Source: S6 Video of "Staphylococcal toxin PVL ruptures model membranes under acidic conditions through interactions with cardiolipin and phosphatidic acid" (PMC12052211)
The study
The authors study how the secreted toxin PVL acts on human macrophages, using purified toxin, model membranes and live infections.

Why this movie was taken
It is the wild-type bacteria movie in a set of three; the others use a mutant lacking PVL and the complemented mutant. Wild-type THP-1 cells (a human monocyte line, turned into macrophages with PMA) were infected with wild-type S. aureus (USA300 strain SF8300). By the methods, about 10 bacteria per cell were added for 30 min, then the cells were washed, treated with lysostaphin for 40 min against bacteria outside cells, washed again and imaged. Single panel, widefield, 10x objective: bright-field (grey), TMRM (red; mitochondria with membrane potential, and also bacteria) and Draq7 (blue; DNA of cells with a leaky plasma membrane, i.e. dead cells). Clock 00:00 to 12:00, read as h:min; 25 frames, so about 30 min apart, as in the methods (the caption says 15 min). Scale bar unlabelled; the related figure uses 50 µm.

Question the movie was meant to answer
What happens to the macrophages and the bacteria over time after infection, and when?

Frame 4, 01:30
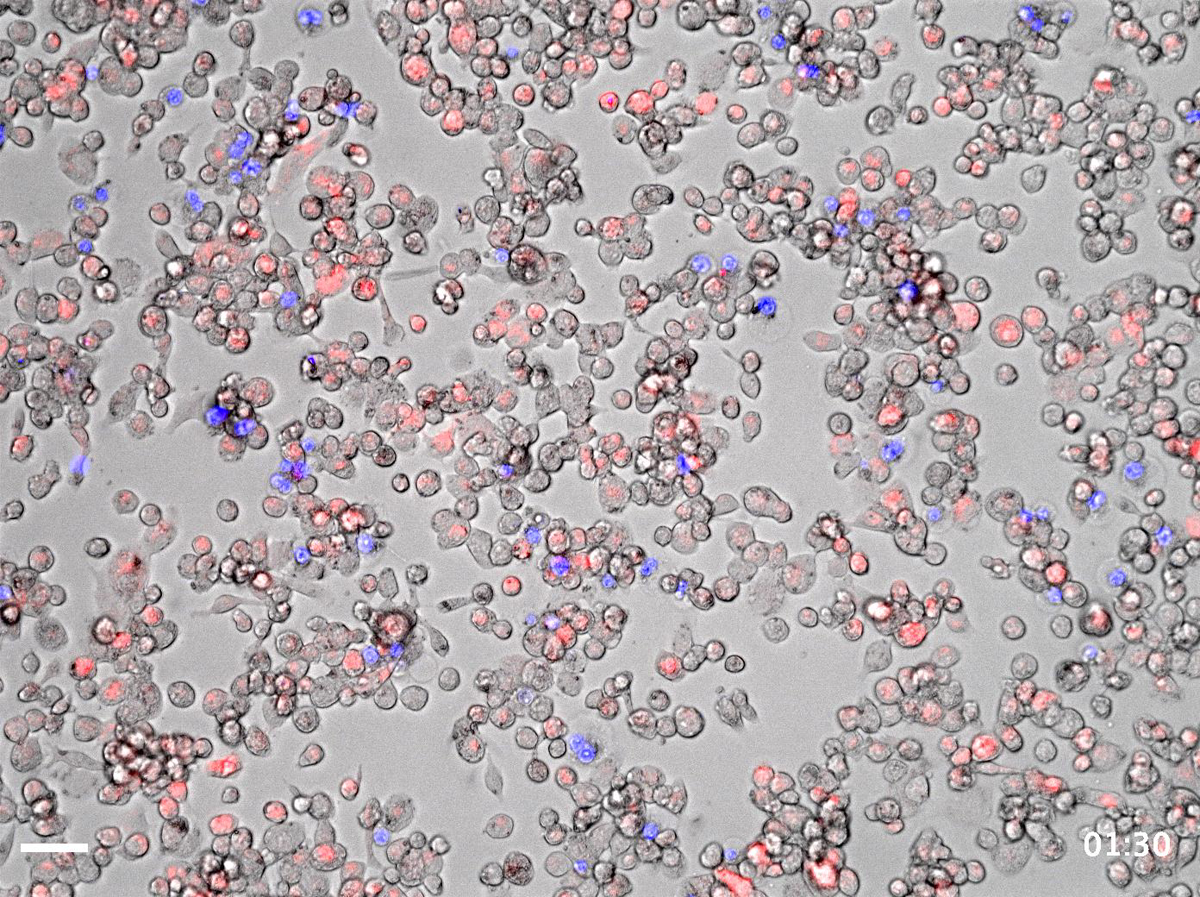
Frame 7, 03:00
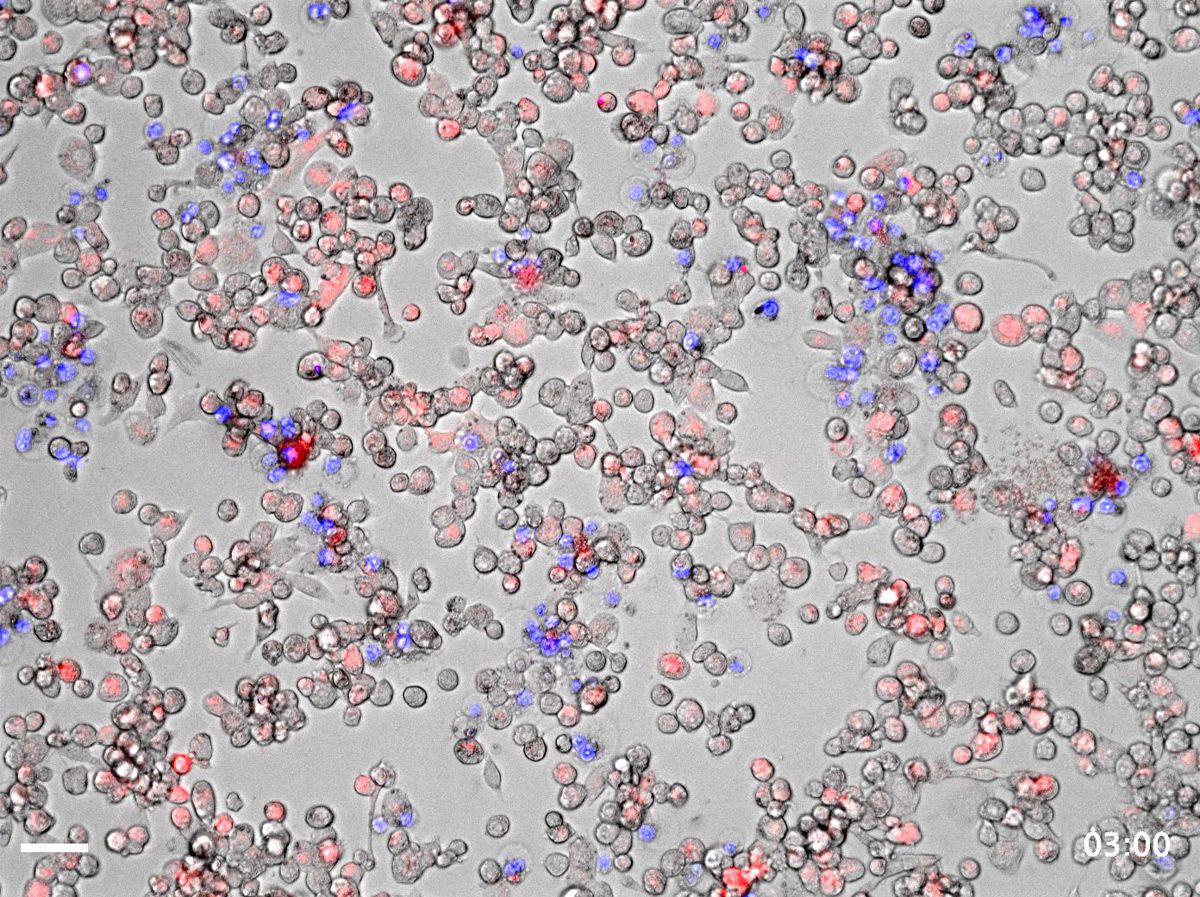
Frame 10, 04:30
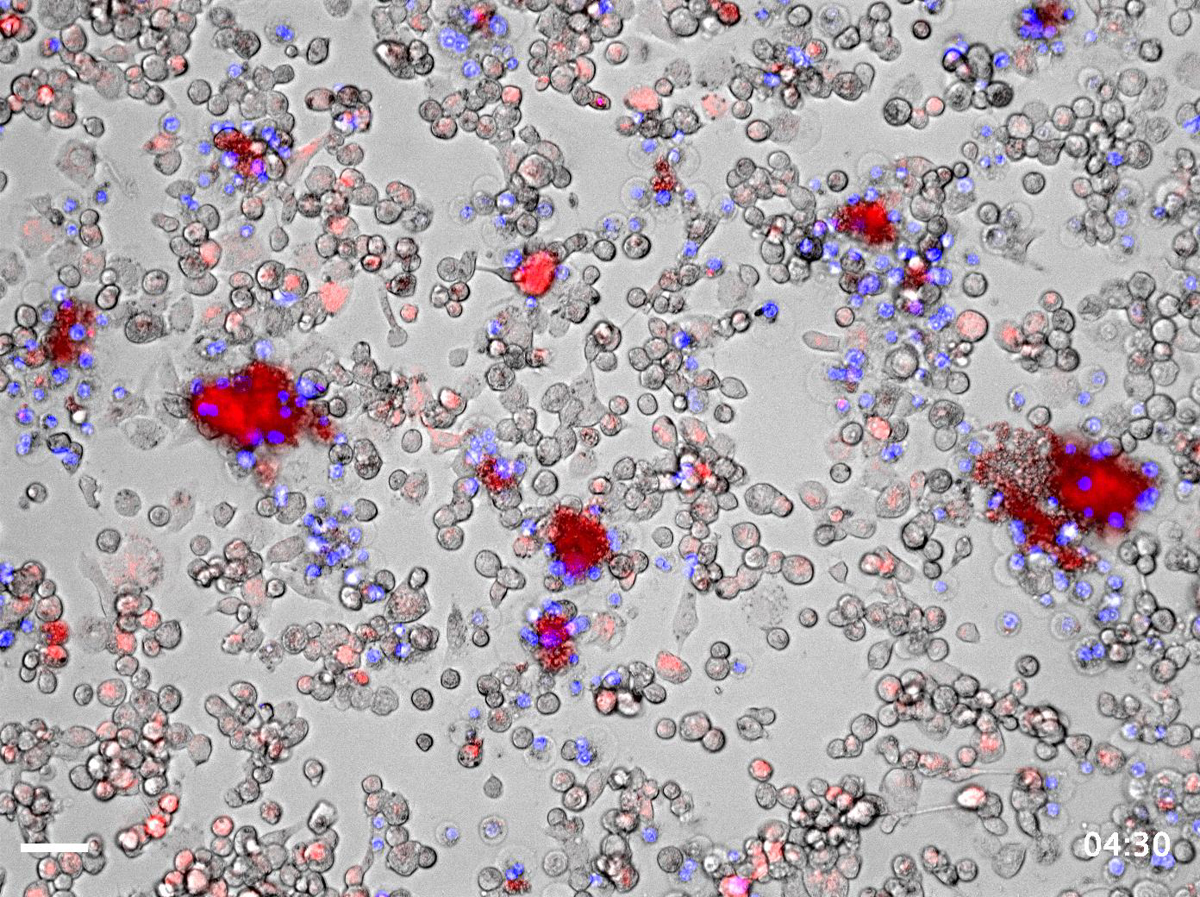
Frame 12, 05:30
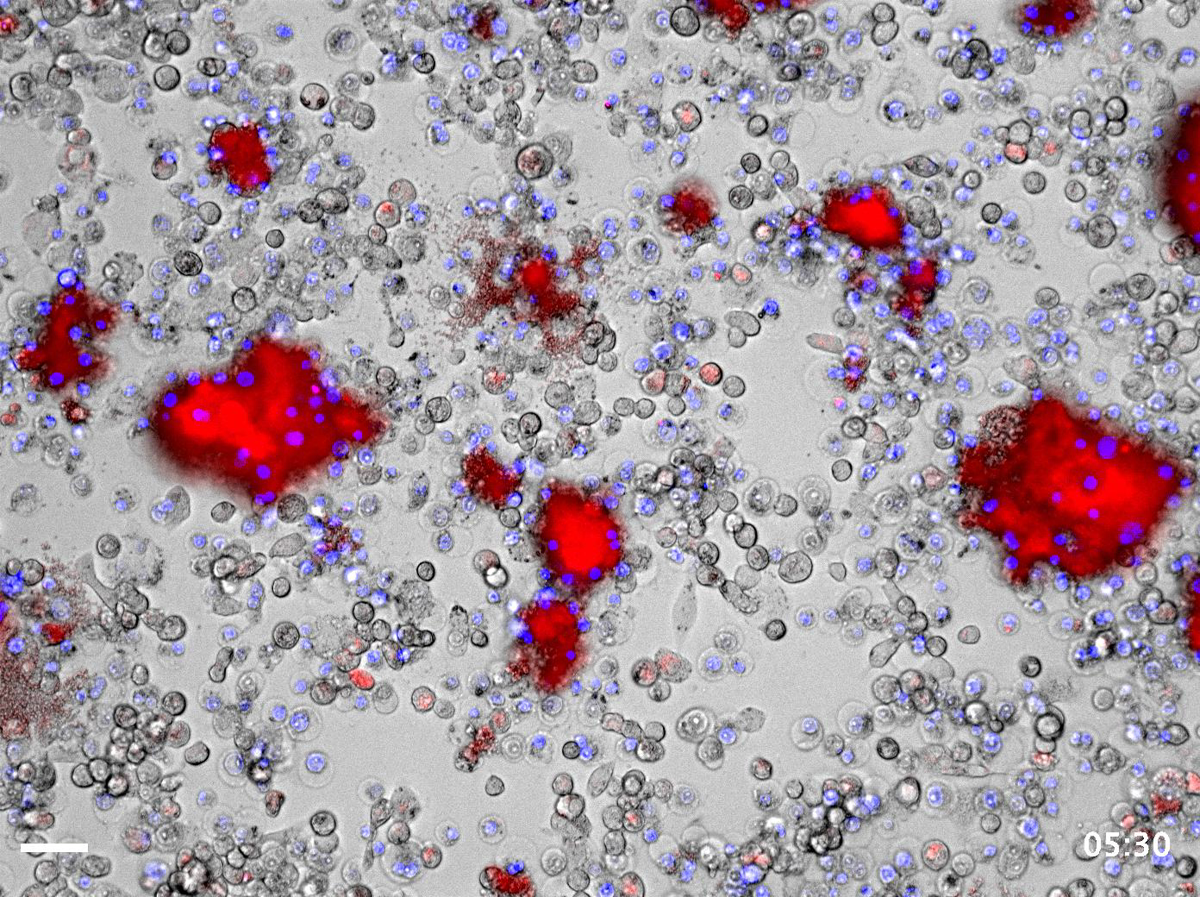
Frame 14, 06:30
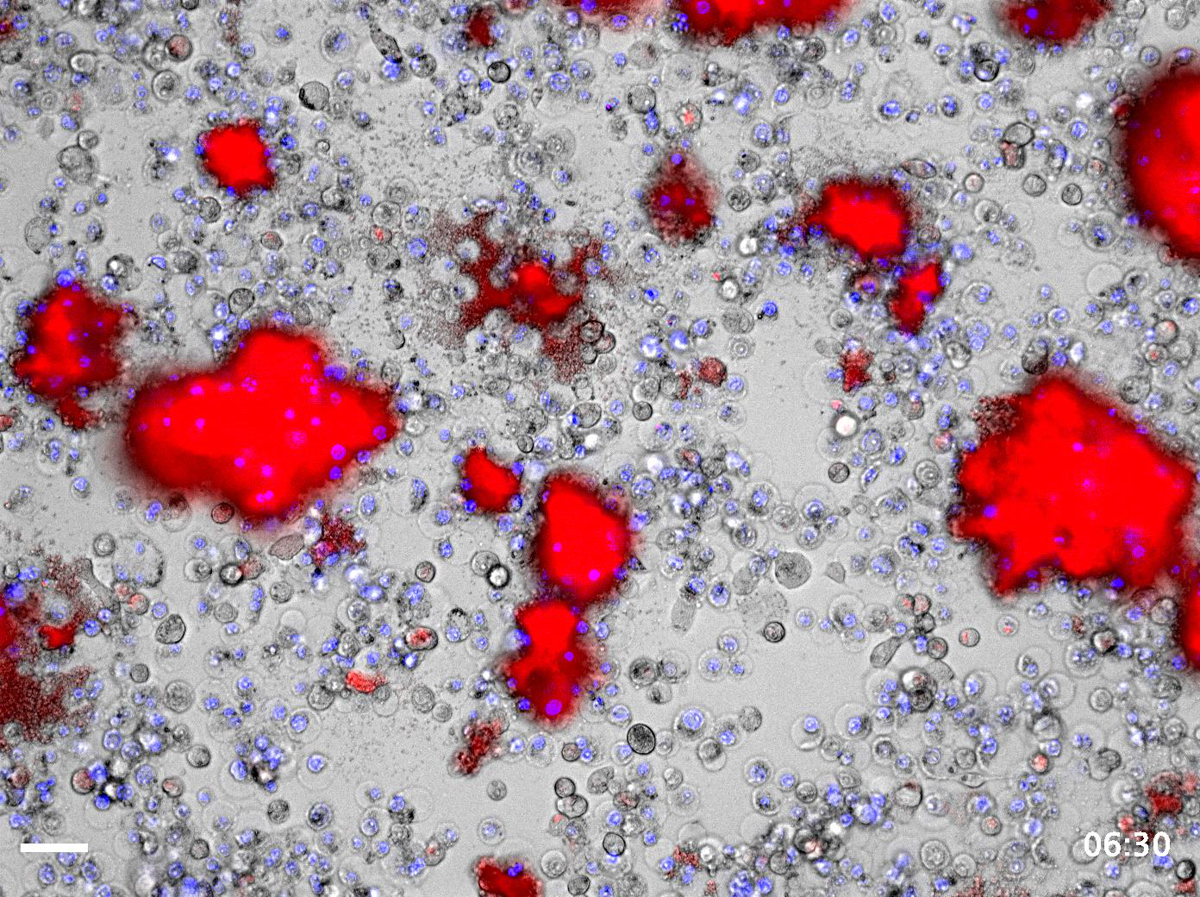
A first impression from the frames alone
A bacteria-packed host appears leaky for about two hours before it bursts open. Seen: a TMRM-bright mass grows inside one rounded outline from 03:00, overlaps Draq7 from about 03:30, remains compact at 05:00, and becomes a smaller core with a wide granule spray at 05:30. Inference: plasma-membrane leakage and bacterial release can be separate steps, so a permeable corpse may serve as a sheltered growth compartment. At 10x the Draq7 could belong to an overlapping neighbour.

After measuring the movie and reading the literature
Dead macrophage fills with bacteria, then bursts
In one cell here, and more clearly in one cell of a sister movie, a macrophage that already lets in a dead-cell dye holds a growing ball of Staphylococcus together for roughly two hours before bacteria spill out, a sequence the authors already describe in their Figure 5.

What cannot be said comes first. Nothing in these files tests whether a leaky corpse shelters bacteria: lysostaphin was washed away before imaging, and there is no membrane or cytosol marker.

The observation itself is real, for one mass. It is red at 02:30 and grows from 175 to 1839 px by 05:00 with a smooth dark rim. At 05:30 its outline breaks (solidity 0.97 to 0.79) and granules fill the spaces between neighbouring cells. Draq7 rises in it at 03:00-03:30, 1.5-2.5 h before the spill.

Several measurements cut against the first reading. The Draq7 is not retained: it peaks at 04:00 and is mostly gone by 04:30, while an adjacent nucleus is steady. Growth starts before leakage. The core does not shrink by threshold at 05:30. High solidity is not proof of a host shell, because S8 colonies around several nuclei share it. At 10x with dead neighbours touching, dye ownership is inferred.

S5, with GFP bacteria at higher magnification, supports the order directly. The host nucleus turns Draq7-positive at frame 9, GFP area grows from 601 to 5123 px until the cell is a disc, and bacteria spill at frame 22. So in 2 of 2 cells that could be followed, leakage and release are separate steps with growth between them. Most masses in S6-S8 look instead like ragged colonies around dead cells. Hence no frequency, no general route and no PVL effect can be stated.

The source paper already reports this. Its Fig 5 and text describe macrophages that stain as dead with bacteria in compartments, then fill completely, then release bacteria by 220 min. The wider idea, a leaky macrophage as a growth niche, is published for M. tuberculosis. What remains from this cell is a second example.

Two side points may help the authors. By eye, the S6-S8 fields at 04:00 match the bafilomycin row of Fig 6D rather than the DMSO row, though the captions name no drug; this should be settled before the movie's timing is used as an untreated baseline. And in both followed hosts Draq7 fades before rupture. Nuclease digestion is one possibility, but screening or focus explain it as easily; I give it 12%.

Overall: sound, and already in the source paper.

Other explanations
(1) Extracellular colony on dead cells, about 15%. For: most masses in S6-S8 look like this, and solidity does not exclude it. Against: rim at frames 9-11 and a sudden change of shape and texture. (2) Draq7 from an overlapping dead neighbour, about 20-25% (overlaps the other rivals). For: touching nuclei at frames 7-11. Against: blue spreads across the mass at frames 8-9 and fades there while the neighbour is steady. (3) Shell of two or more fused or engulfing cells, about 20%: final diameter about 37 µm if the 65 px bar is 50 µm, larger than most cells. (4) Display or drift artefact, under 3%: drift under 3 px, no field-wide blue loss. (5) Red is host mitochondria, under 3%: it grows and disperses as granules.

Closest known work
Nearest: PMC12052211 (source, opened): same bacterium and host, same order of death stain, filling, escape. Left as new by this cell: nothing beyond a second example in the TMRM movie. PMC5350509 (opened in passages): M. tuberculosis continues replicating in PI-positive human macrophages that keep their shape, before reaching the extracellular milieu; same idea, other pathogen, slower. PMC5319838 (opened in passages): M. tuberculosis grows in DRAQ7-positive dead macrophages, faster than outside, without bursting out. PMC6299164, PMC2169301, PMC7773986 (search openings only): S. aureus replication in, or exit from, host cells; no leak-to-burst interval in what was shown.

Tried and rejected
Area and solidity were tracked for the listed larger masses in S6 (16 masses), S7 (10) and S8 (27): no further clean single-host burst was identified, and only some were inspected by eye. Solidity as a marker of a host shell: rejected, since S8 colonies reach 0.93-0.97. Crops of two S8 sites and two S7 masses show growth around dead cells, not one rimmed host. Field-wide Draq7 fade between frames 9 and 10: rejected (field blue fraction 0.033 to 0.036, neighbour steady). A nuclease search gave no direct precedent. PVL dependence cannot be claimed.

